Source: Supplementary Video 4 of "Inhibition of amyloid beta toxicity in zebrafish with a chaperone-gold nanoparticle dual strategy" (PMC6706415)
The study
The authors inject human amyloid beta 42 peptide (Aβ) into the brain of zebrafish to set up a toxicity model, and test gold nanoparticles coated with the milk protein beta casein, given separately into the circulation, against it.

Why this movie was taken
It documents the injection method. The text cites it for cerebroventricular microinjection of Aβ in 5-day-old AB wild-type larvae, anaesthetised with tricaine and positioned on a 1% agarose gel plate. A glass capillary needle on a pneumatic injector (20 psi) is aimed at the ventricular space; the stated volume is 5 nL in PBS. Single view, ordinary light microscopy, no fluorescent marker described; the dark colour is not a reporter. The larva is seen with its head towards the top, and the blurred needle comes from the right. No scale bar, clock or label is visible in the frames supplied; frame interval is not stated. The exact dose in this clip is not given.

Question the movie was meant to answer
How is the injection carried out, where does the needle go relative to the larva, and what visibly happens to the larva during it?

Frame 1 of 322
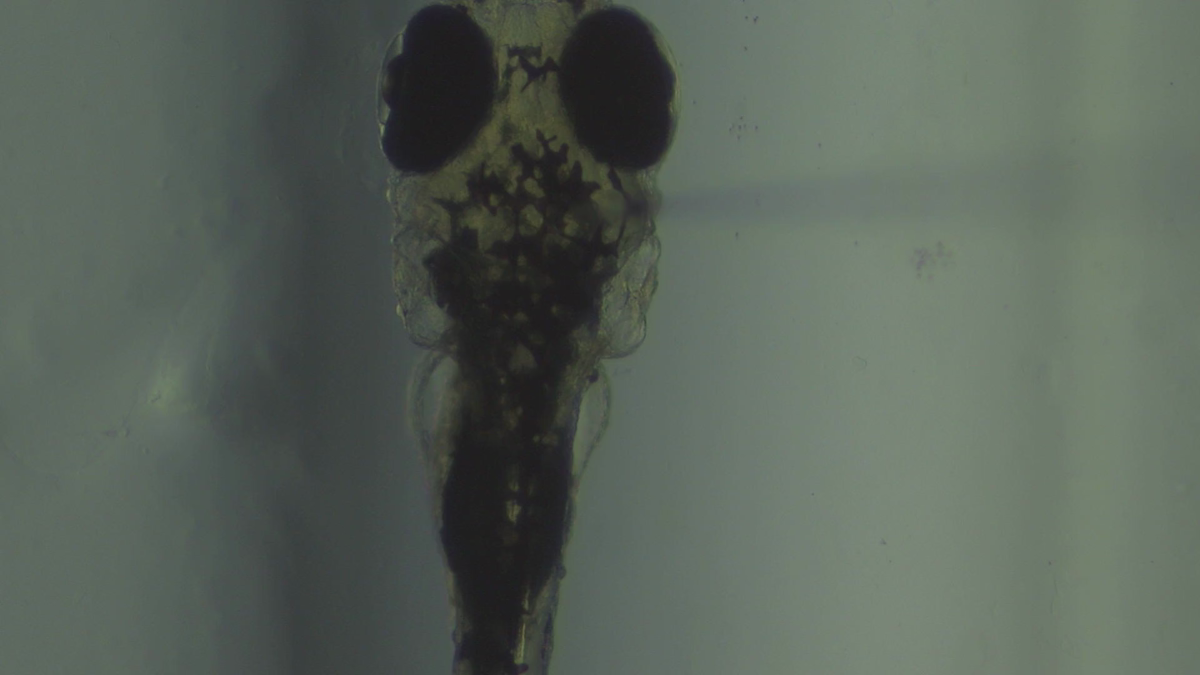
This is an anaesthetised 5-day-old zebrafish larva, viewed from above, with its brain lying beneath the translucent skin between and behind the pigmented eyes. Branched melanophores on the head stand out because their melanin absorbs light; their extended, dark arms show that the pigment is dispersed, and they hide much of the midbrain and hindbrain. Clear tissue bulges on either side of the hindbrain, probably the opercular and ear region, with the thin pectoral fins folded back behind it.

Inside the brain, connected ventricles hold cerebrospinal fluid, which in zebrafish is moved by cilia, heartbeat and body movement. Aβ delivered there would bypass the blood–brain barrier and reach the tissue lining the ventricles, which is why this route is used to model amyloid toxicity. Tricaine blocks mainly neuronal voltage-gated sodium channels; at standard doses larval muscle can still be driven directly (PMC4121177), so an escape would fail because the nerves are silent.

The larva lies straight, with no visible swelling or distortion of the head. The needle already approaches from its right flank, its shadowy end overlapping the head margin just behind the eye. Because the needle is out of focus, overlap does not prove that it has pierced the skin, and the ventricle itself cannot be made out. Nothing yet shows that fluid has been delivered.

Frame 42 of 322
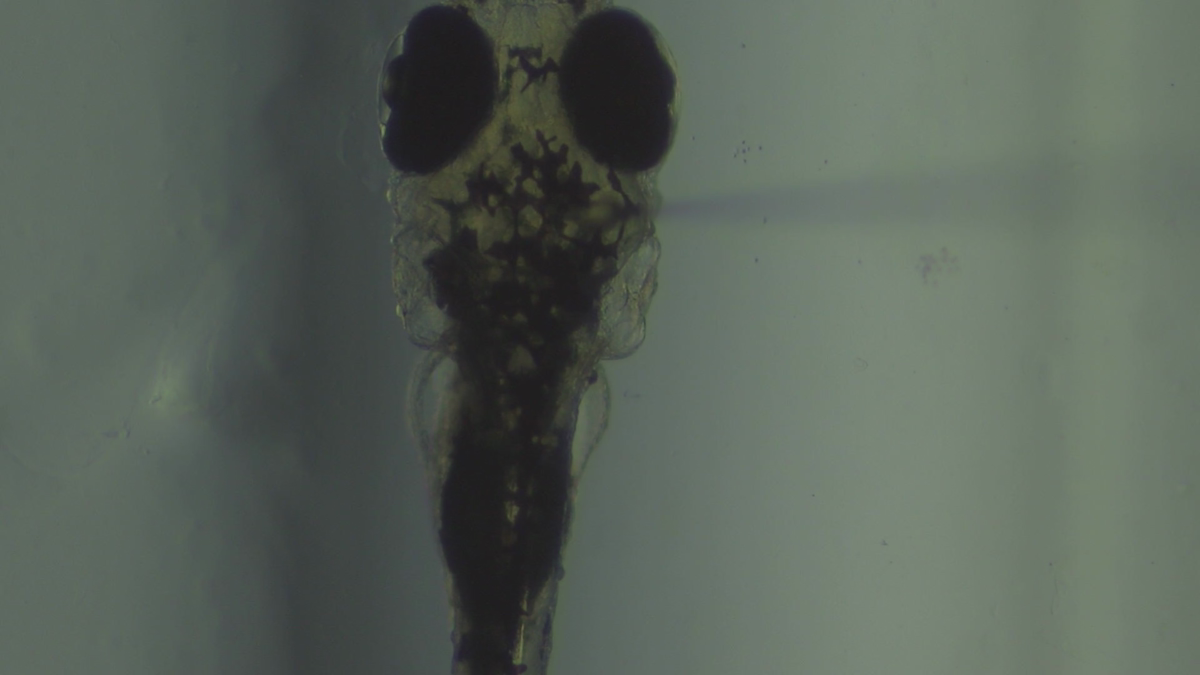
The larva remains still and undeformed while the needle is adjusted at the right side of its head, just behind the eye. The needle's shadow narrows and sharpens and its end shifts slightly tailward, so the operator is probably changing its height and aim. The head is not pushed sideways, and its skin shows no clear dent or recoil.

In zebrafish larvae, trigeminal sensory endings in the head skin detect touch and can trigger a fast escape through hindbrain circuits that include the Mauthner cells. No such bend appears here, which fits tricaine blocking the sodium channels this reflex needs, but a needle that is only hovering above the skin would look the same. The stillness therefore cannot show whether contact or piercing has occurred.

The spaces between the head melanophores have not visibly widened and the head outline is unchanged, so there is still no sign of fluid expanding the ventricles.

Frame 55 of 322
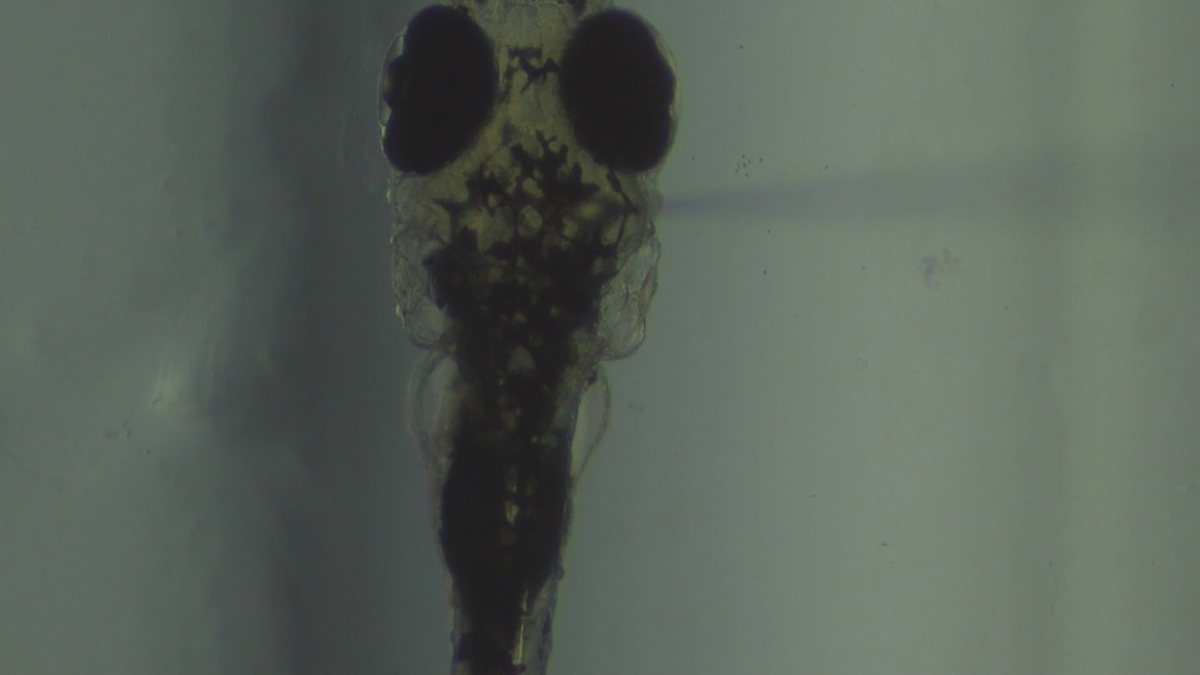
The larva does not visibly change over this interval. Its head outline, the clear tissue beside the hindbrain and the pectoral fins all keep their positions, while the needle stays at the right head margin just behind the eye, with only a slight shift in its blurred shadow.

The head melanophores act as natural landmarks on the overlying tissue. Their arms and the gaps between them keep the same arrangement, so the needle is not measurably dragging or stretching the skin. A firm push before puncture would probably dent the margin or shift these cells, so the needle is more likely hovering, touching lightly or already resting in place than pressing inward. A view from above cannot separate these options.

The needle's line points across the head at roughly the midbrain–hindbrain level, consistent with the stated ventricular target, but nothing shows that the tip has reached it or that Aβ has been released.

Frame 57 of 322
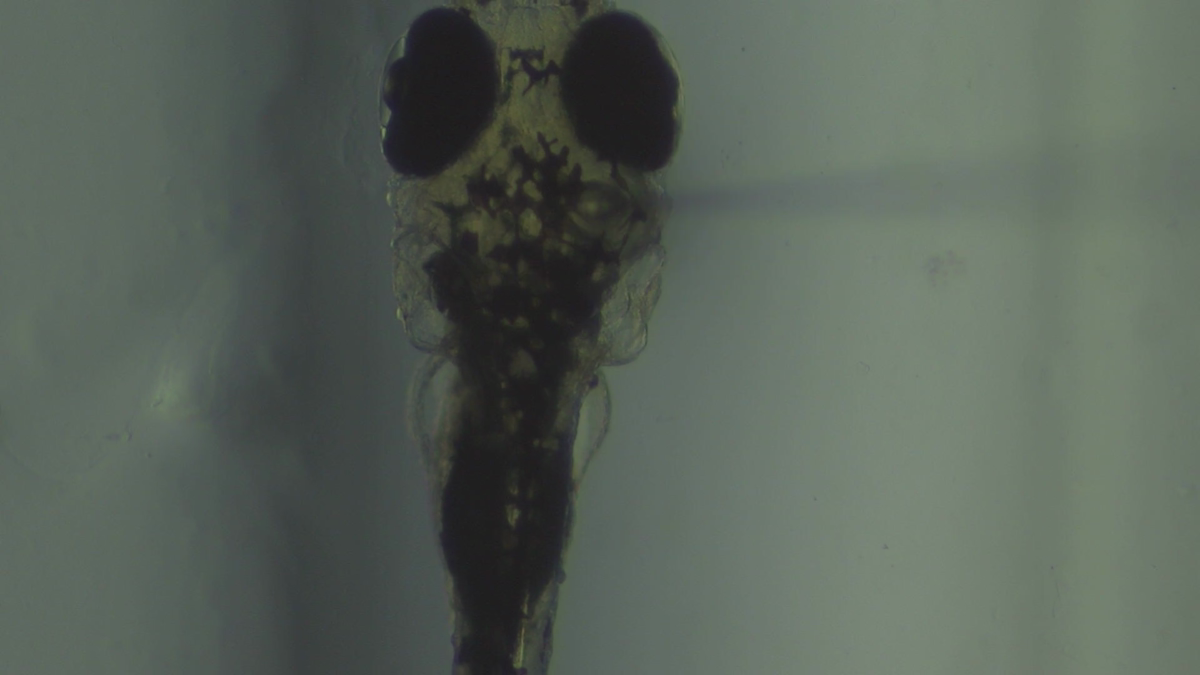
The head surface behind the right eye is now being disturbed by the needle, the first clear sign of contact. It begins abruptly after frame 55: nested curved contours form around a pale spot just inside the head margin, and nearby melanophore arms blur and shift, while those along the midline keep their pattern. The head also moves very slightly tailward, but a fleck on the plate moves by about the same amount, so the larva is being carried with its support rather than pushed, and it makes no body bend.

At this age the epidermis is about two cells thick over a basement membrane, and such an elastic sheet usually dents before it gives way. The contours may be a dimple bending the light as the tip presses from above. A film of liquid drawn up between the glass and the wet skin would act as a lens and could look the same, and a concurrent focus change accounts for some of the blur.

A pale spot at the needle's end has been present since the first frame and moves with the needle. It is probably light passing through the out-of-focus glass, so its presence at frame 55 does not show earlier contact. Puncture, ventricular entry and Aβ release remain unproven.

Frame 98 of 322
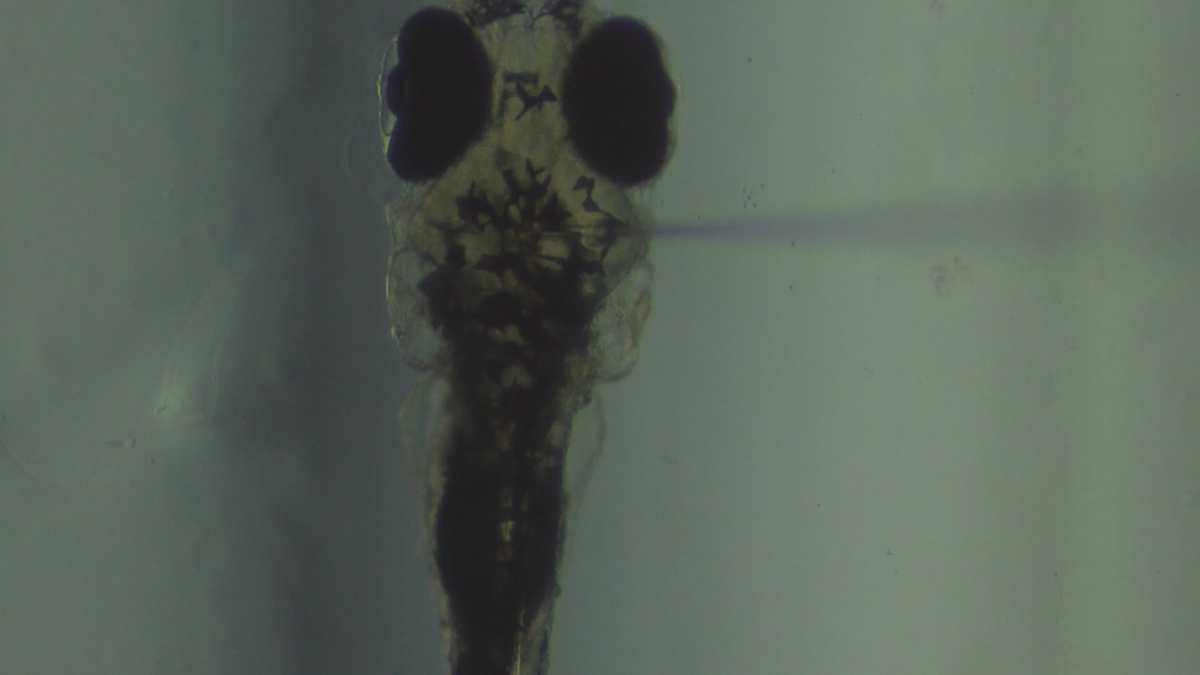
The needle has probably entered the tissue behind the right eye, although its depth is hidden. The ringed depression tightens to a small dark spot around the needle, with streaks fanning toward the midline. From about frame 84 two fine, parallel, straight lines continue the needle's axis inward through the melanophore field, and by frame 91 they reach close to the midline. They are probably glass walls: in the paper's Supplementary Video 5, a needle extending across a larva's body shows the same pair of parallel lines. The other streaks, which diverge from the axis, are more likely taut skin folds.

The tissue has not relaxed. The melanophores behind the right eye stay displaced toward the midline, and the left eye looks about 8% narrower than at the start, so the head is probably being rolled slightly away from the needle as it is pushed. Refocusing onto the upper head sharpens everything, and glass lying in the liquid film on top of the skin could give the same lines.

The lines end at about the midbrain–hindbrain level, plausible for the ventricle, but a view from above cannot tell over it from in it. The larva makes no visible escape bend, a stronger sign of effective anaesthesia now that its tissue has clearly been loaded. The head shows no general swelling, and clear PBS carrying Aβ could enter unseen, so release remains unproven.

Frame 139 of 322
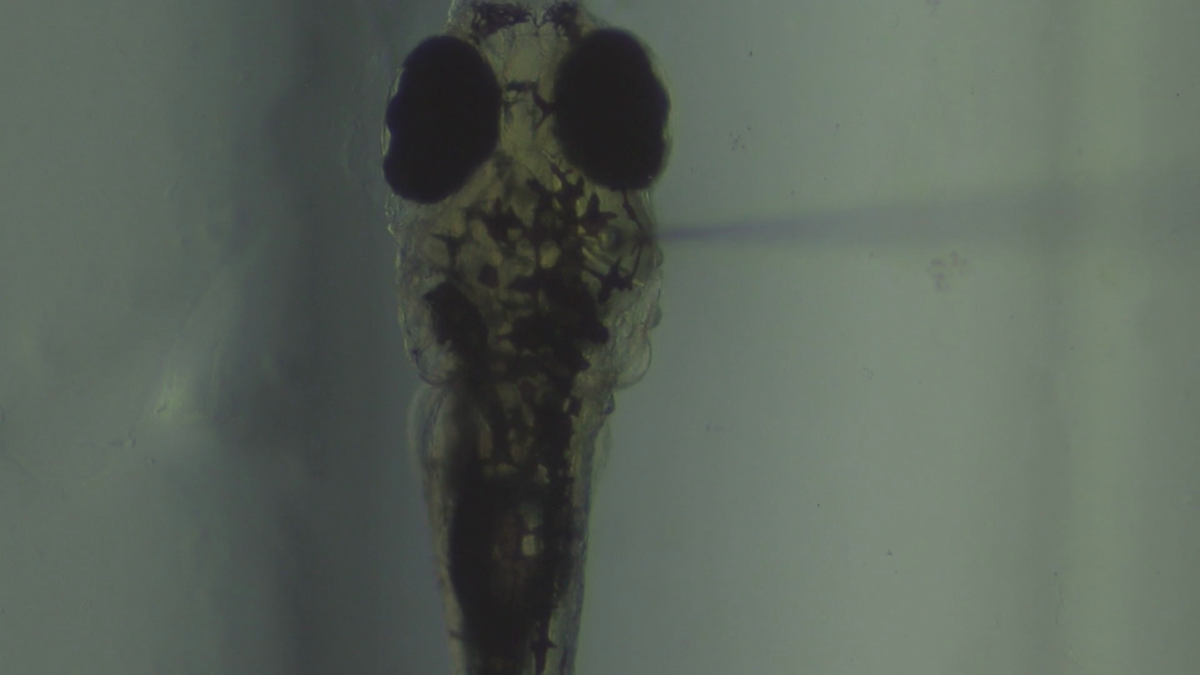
The anaesthetised larva is rolling about its long axis, probably turned passively by the needle as it is drawn back. Until frame 113 the tip is still pushed inward, and the parallel lines lengthen toward the midline. Between frames 113 and 114 they shorten abruptly, and the nearby melanophores spring toward the needle by about 4% of the head's width while the eyes and the plate hardly move. The tissue had therefore been held under strain and is partly let go in a single step.

From about frame 119 the dorsal melanophores and trunk pigment shift toward the needle side, exposing more of the left flank, while the left eye slides tailward more than the right and broadens. Skin, brain and trunk turn together without the sharp C-bend of an escape, so muscle contraction is an unlikely cause. A tip caught in tissue, or held to the wet skin by liquid, would turn the body this way as it is withdrawn; downward pressure on the right side could too.

The lines keep shortening along the needle's axis into a fan, then give way to curved ridges beside the entry point. Shortening along the axis suits glass being pulled out better than skin folds, which supports the reading at frame 98. The changed head outline is explained by the roll, so it gives no evidence of ventricular swelling or Aβ release.

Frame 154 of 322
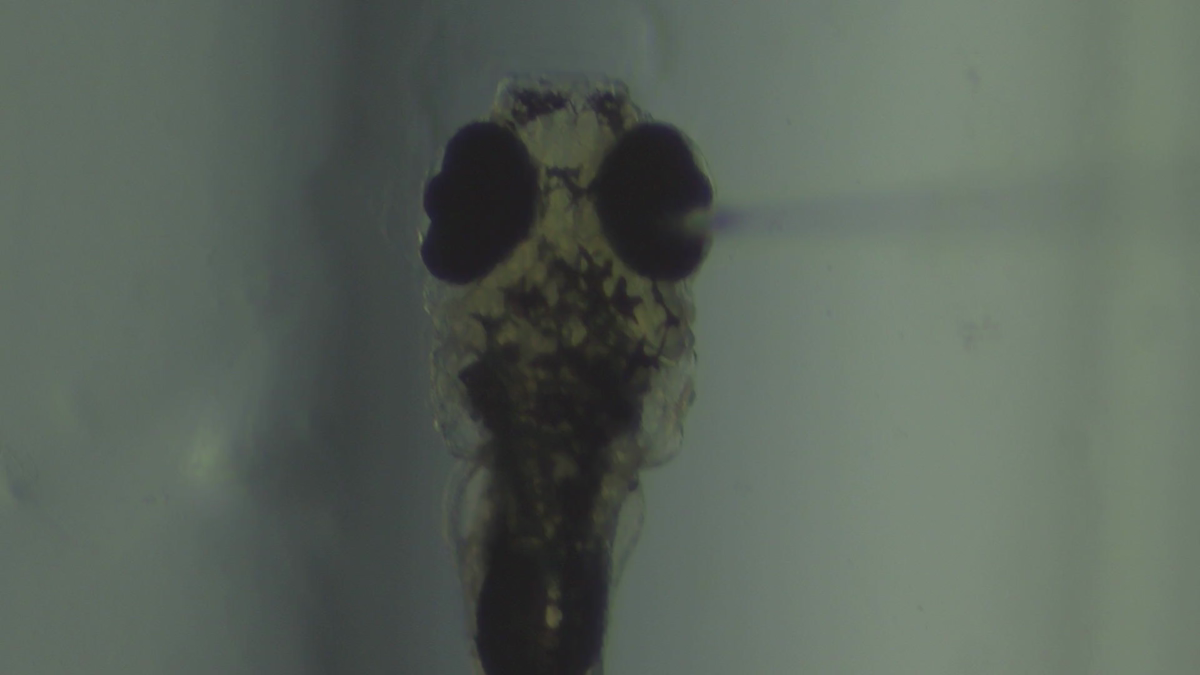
The larva is dragged along by the withdrawing needle and then let go. Between frames 140 and 142 its whole head slides tailward, and by frame 145 it has been drawn toward the needle by about 9% of its width, while marks on the plate stay still. The rings beside the entry site broaden during this pull and are still there at frame 146. One frame later they are gone, the tip is outside the head margin, and the head has sprung most of the way back, with the roll largely undone. The drag and rapid reversal without a C-bend show that the needle was gripping the larva, with elastic skin and deeper tissue storing the strain.

The grip may have come from a tip buried in tissue or from liquid holding the glass to wet skin; the movie does not separate them. The straight lines vanish with the needle, as glass would, while faint ridges remain in the skin near the contact site to frame 152, so some of the streaks were folds. No wound, bleeding or leak is visible, but a fine puncture could close unseen, and the head shows no lasting swelling to indicate Aβ delivery.

By frame 154 the larva has moved tailward mostly with its plate, which looks like repositioning rather than swimming. The tip now overlaps the right eye, probably above it, since the eye is not visibly dented.

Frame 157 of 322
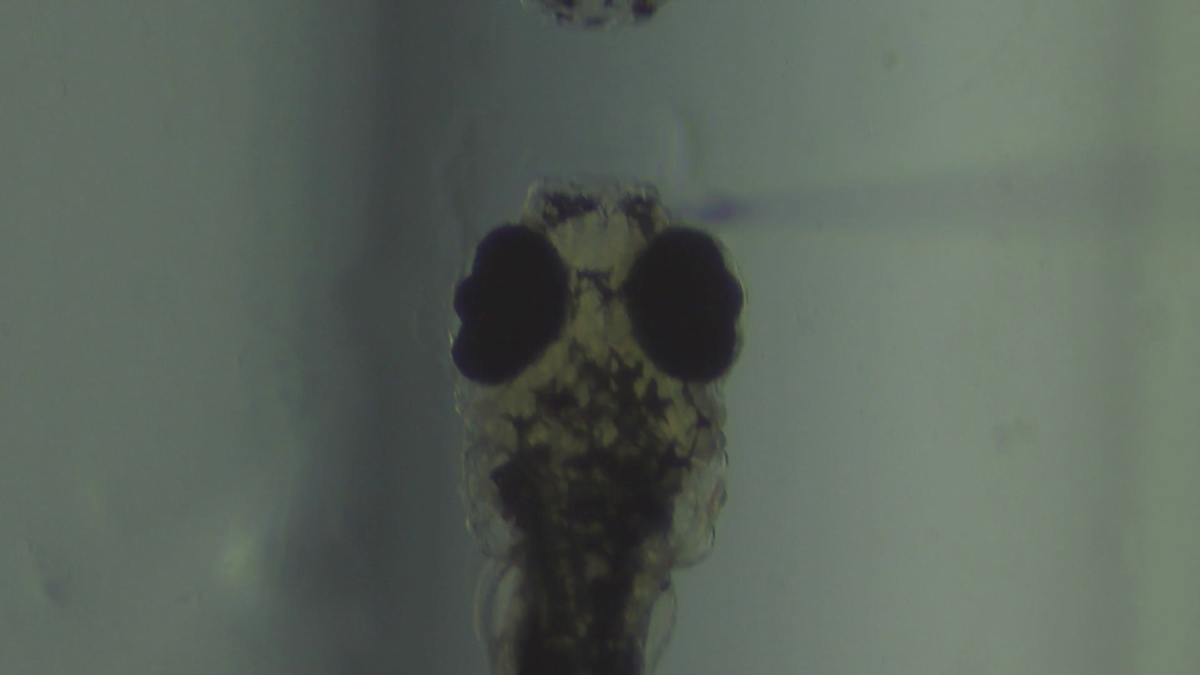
The anaesthetised larva is being carried away from the needle, with no sign of swimming. Its head, fins and trunk shift tailward and slightly toward the needle side as one unit, and marks on the plate move by about the same amount. The trunk stays straight, without a tail beat or C-bend, as expected while tricaine silences the nerves that would drive the muscles.

The tip passes across the right eye and ends up free beside the snout. The eye neither dents nor rotates and its pigmented outline is unchanged, which supports the earlier view that the needle lay above it without catching.

The head melanophores keep their spacing and the head outline stays symmetrical, so no lasting swelling or visible leak has appeared. This does not rule out a small Aβ dose that the ventricles accommodated.

A second pigmented body now enters ahead of the snout, probably another larva in the same row, suggesting that the operator is moving on to it.

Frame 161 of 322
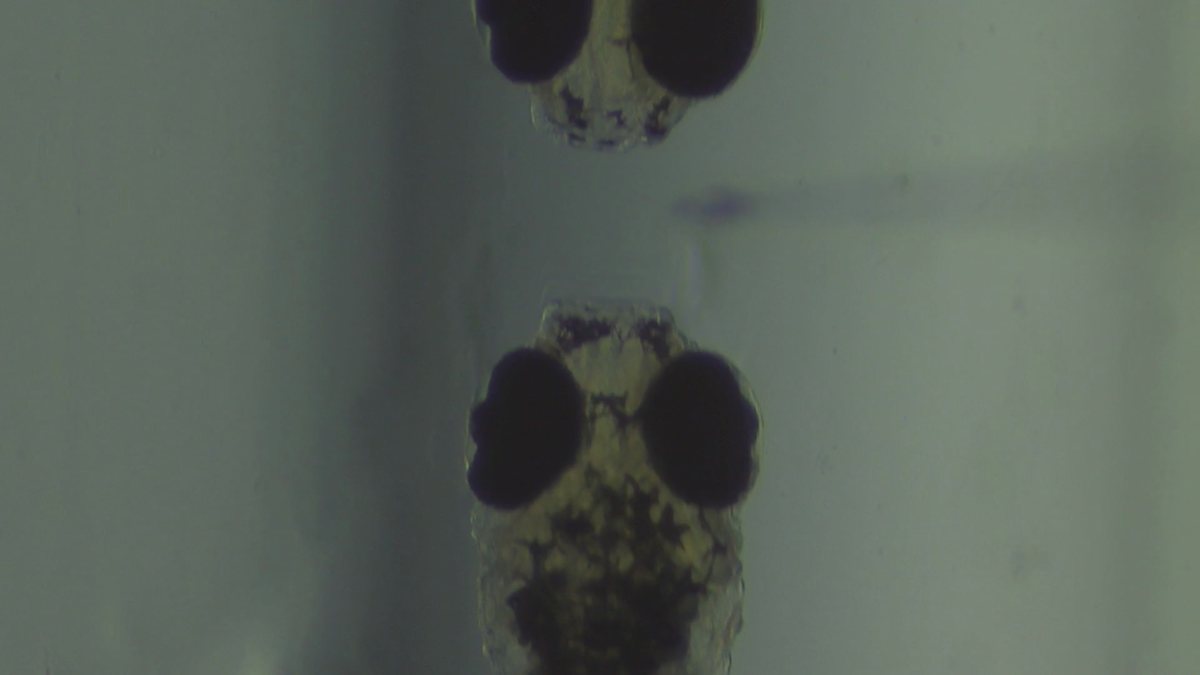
The two larvae are being carried passively past a needle that stays in place, and neither is swimming. The pigmented body ahead of the snout is now clearly a second larva: paired eyes and a melanophore-speckled snout come into view, facing the first larva head-to-head. The gap between the snouts stays almost constant while both shift in the first larva's tailward direction, with the largest step between frames 158 and 159, and the plate takes that same step. Two animals swimming independently would be unlikely to match like this, so plate movement is the best explanation.

Awake larvae of this age can sense sudden water motion through lateral-line hair cells and the inner ear and respond by swimming. No eye rotation or head turn appears, which fits tricaine anaesthesia, though the tails are out of view.

The needle now lies between the snouts, clear of both heads. The first larva's visible head melanophores keep their pattern, with no delayed swelling or leak, so Aβ delivery remains unproven.

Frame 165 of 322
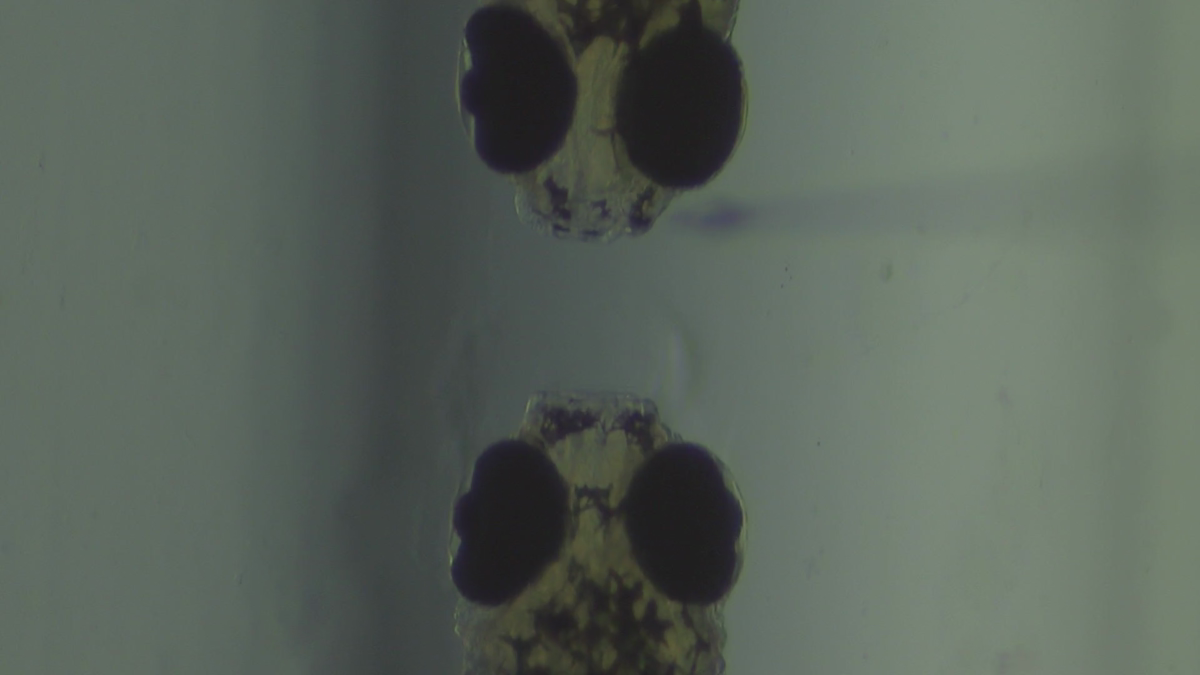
The second anaesthetised larva is being brought to the needle, still passively. Both larvae travel together with the gap between their snouts nearly constant, and the movement slows after frame 163 as the needle comes level with the second snout. No tail-driven yaw or independent eye movement appears, so plate movement still explains it best, with the operator probably slowing to aim.

Because this larva faces the other way, the needle approaches its left side. That should matter little for delivery, because the hindbrain ventricle lies on the midline. The blurred tip is beside the snout, near the olfactory region and well ahead of the midbrain–hindbrain melanophores now entering view, and the skin does not dent. The eye on the needle side sits slightly further forward and looks broader, probably because the head is slightly rolled or turned. This was already so at frame 161, so the needle did not cause it.

The first larva's visible head shows no new distortion, but its hindbrain has left view, so late swelling there can no longer be judged.

